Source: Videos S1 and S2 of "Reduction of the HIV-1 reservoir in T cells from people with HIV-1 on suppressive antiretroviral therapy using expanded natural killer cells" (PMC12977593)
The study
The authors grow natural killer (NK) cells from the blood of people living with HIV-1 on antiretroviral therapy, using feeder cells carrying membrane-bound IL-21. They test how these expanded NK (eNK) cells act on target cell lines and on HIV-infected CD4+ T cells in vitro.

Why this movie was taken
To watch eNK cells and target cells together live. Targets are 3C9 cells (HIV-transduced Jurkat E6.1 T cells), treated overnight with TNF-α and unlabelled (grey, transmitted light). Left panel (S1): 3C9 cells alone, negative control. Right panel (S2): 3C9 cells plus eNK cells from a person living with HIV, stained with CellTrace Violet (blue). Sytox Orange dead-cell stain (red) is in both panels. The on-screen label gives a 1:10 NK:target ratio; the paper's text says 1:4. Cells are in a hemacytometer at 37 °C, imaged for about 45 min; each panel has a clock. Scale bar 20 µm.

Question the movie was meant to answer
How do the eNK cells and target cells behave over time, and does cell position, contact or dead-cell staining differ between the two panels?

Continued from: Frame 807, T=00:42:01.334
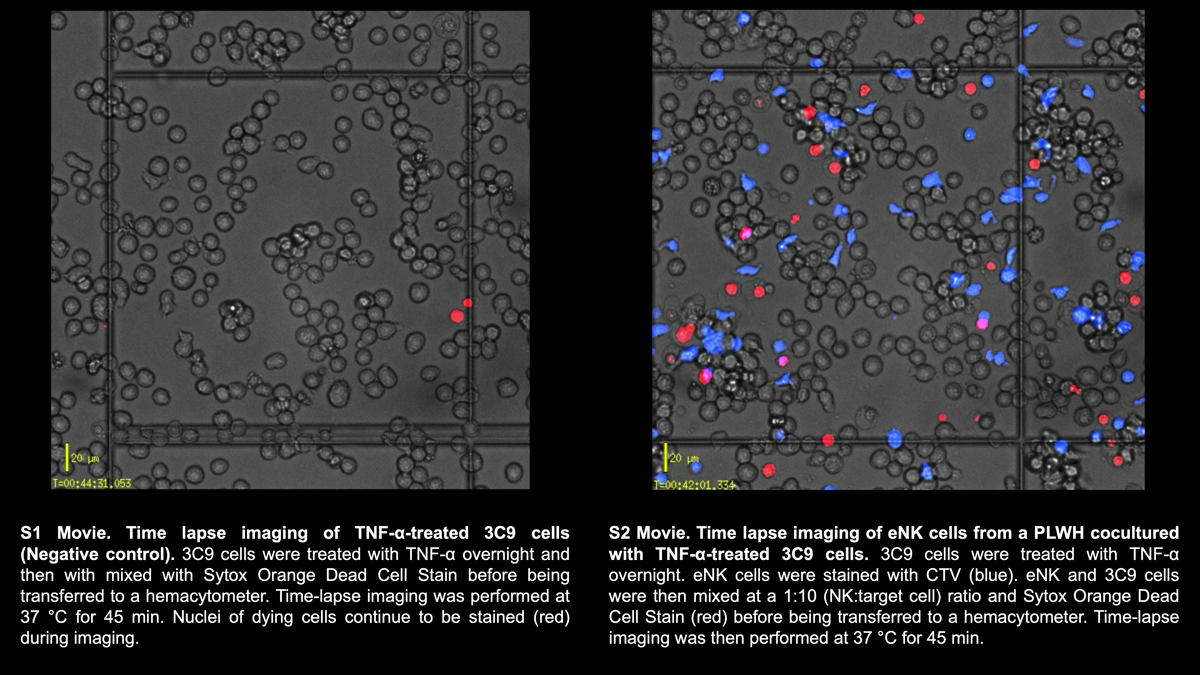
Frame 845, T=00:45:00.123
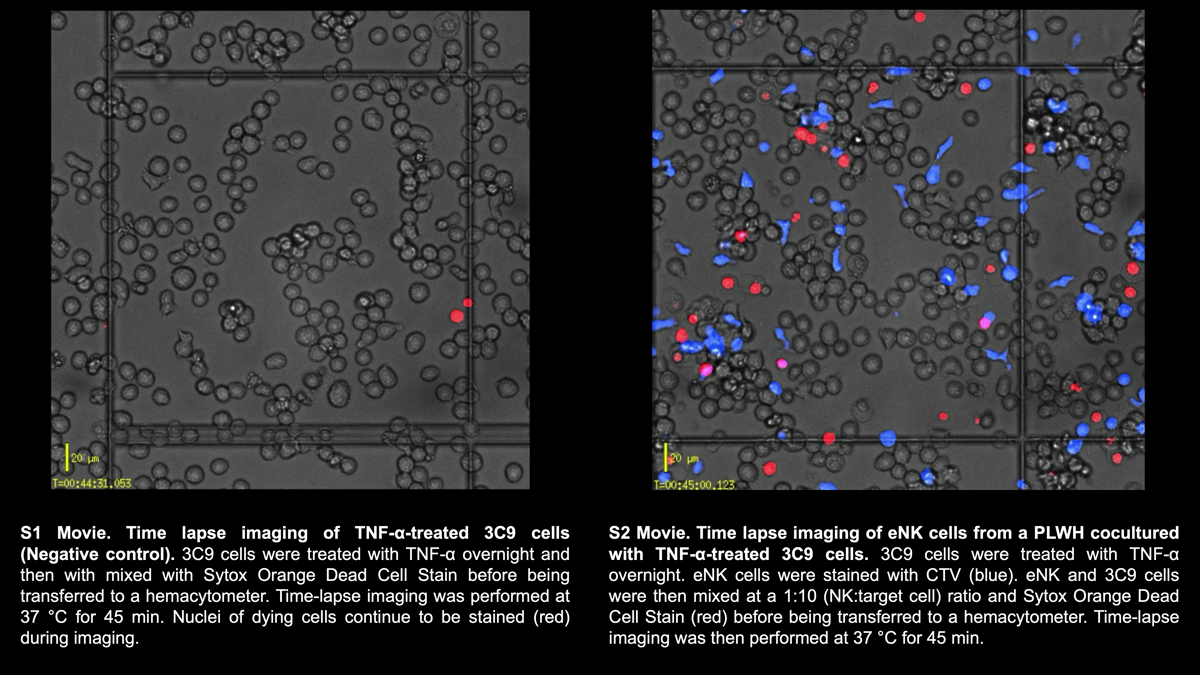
The eNK cells end the run still patrolling, with two more probable membrane failures beside the upper clump. There, faint, grainy Sytox signals appear next to the older corpses from about 42.5 minutes, and both persist to the end, consistent with gradual dye entry. A round eNK cell nearby elongates and crawls roughly 20 µm to meet another, so motility persists. At the right edge and in the middle, eNK cells remain lodged among targets, most of which still exclude Sytox.

The double-positive body left of centre, followed since about 3 minutes, shows its CTV only in some of these frames; a small labelled scrap turning in and out of view on a larger dead cell would explain this. Left of the lower-left clump, the broad Sytox body resolves into separate bodies, confirming overlapping corpses.

Over 45 minutes, Sytox-positive bodies rose from about 10 to more than 30 with eNK cells, a few of them carried in at the right edge, while the control kept two and a speck. Several targets passed from a dark-rimmed state through eNK contact, blebbing or paling, to dye entry, which makes eNK killing the best explanation. Single fields, different crowding and invisible granule release leave its extent and mechanism unproven.

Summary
ENK cells crawl, adhere to and release neighbours; in other work, activating contacts lead to perforin and granzyme release. Sytox reports only the later membrane failure. Over about 45 minutes, TNF-α-treated 3C9 cells alone crawled and clumped, a few stayed blebbed, and the same two corpses and a speck remained. In coculture, about ten Sytox-positive bodies at the start became more than 30, a few carried in at the field edge. The first new signal, at about 3 minutes, was probably a dying eNK cell or fragment. At 5 minutes a round target between eNK cells collapsed into a granular, pale cell; it took up Sytox from 10 minutes. The same order followed left of centre (pale by 12 minutes, compact Sytox by 15.5), beside the upper clump (16.5 minutes), at the right edge (25 minutes) and at the grid line (blebbing at 21, Sytox by 28). One right-edge eNK cell engaged two targets that died in turn. Many other contacts ended, or persisted, without visible lysis.

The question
Largely yes. Position and contact change in both panels: 3C9 cells cluster without eNK cells (control, 1 second versus 44.5 minutes), so clustering and puckering cannot identify attack. eNK cells add rapid shape change, brief serial contacts and some lasting ones. Dead-cell staining clearly differs: unchanged in the control, roughly threefold more bodies in coculture. Several targets were followed from a dark-rimmed state in eNK contact through blebbing or paling to dye entry, so eNK-linked killing is the best explanation. Granule release is not reported, some dead cells are probably eNK cells or entered the field, and single fields differed in crowding and initial deaths.

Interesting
1. Targets change form minutes before Sytox enters: about five minutes above the upper clump, six at the grid line and longer below the lower-left clump. Perforin leakage with swelling, or granzyme-driven apoptosis with later rupture, could each do this. Paling alone is not decisive, since one pale control cell stayed dye-free. Confidence: high for the order, low for mechanism. Test: calcium and caspase or granzyme B sensors, with perforin or caspase inhibition.

2. One right-edge eNK cell met two targets that paled about four minutes apart and both died, while knot neighbours survived. Serial killers are a minority in other work (PMC4820656), and targets may differ in viral expression or ligands. Confidence: moderate for serial killing, low for why others survive. Test: an HIV-expression reporter, tracking each eNK cell for hours.

3. Deaths gather around the upper and lower-left eNK clumps. Several eNK cells may add sublethal hits, as cytotoxic T cells can (PMC8410835), or eNK cells may drag corpses there. Confidence: moderate for the pattern, low for cooperation. Test: count hits by calcium imaging and compare death positions with randomised ones.

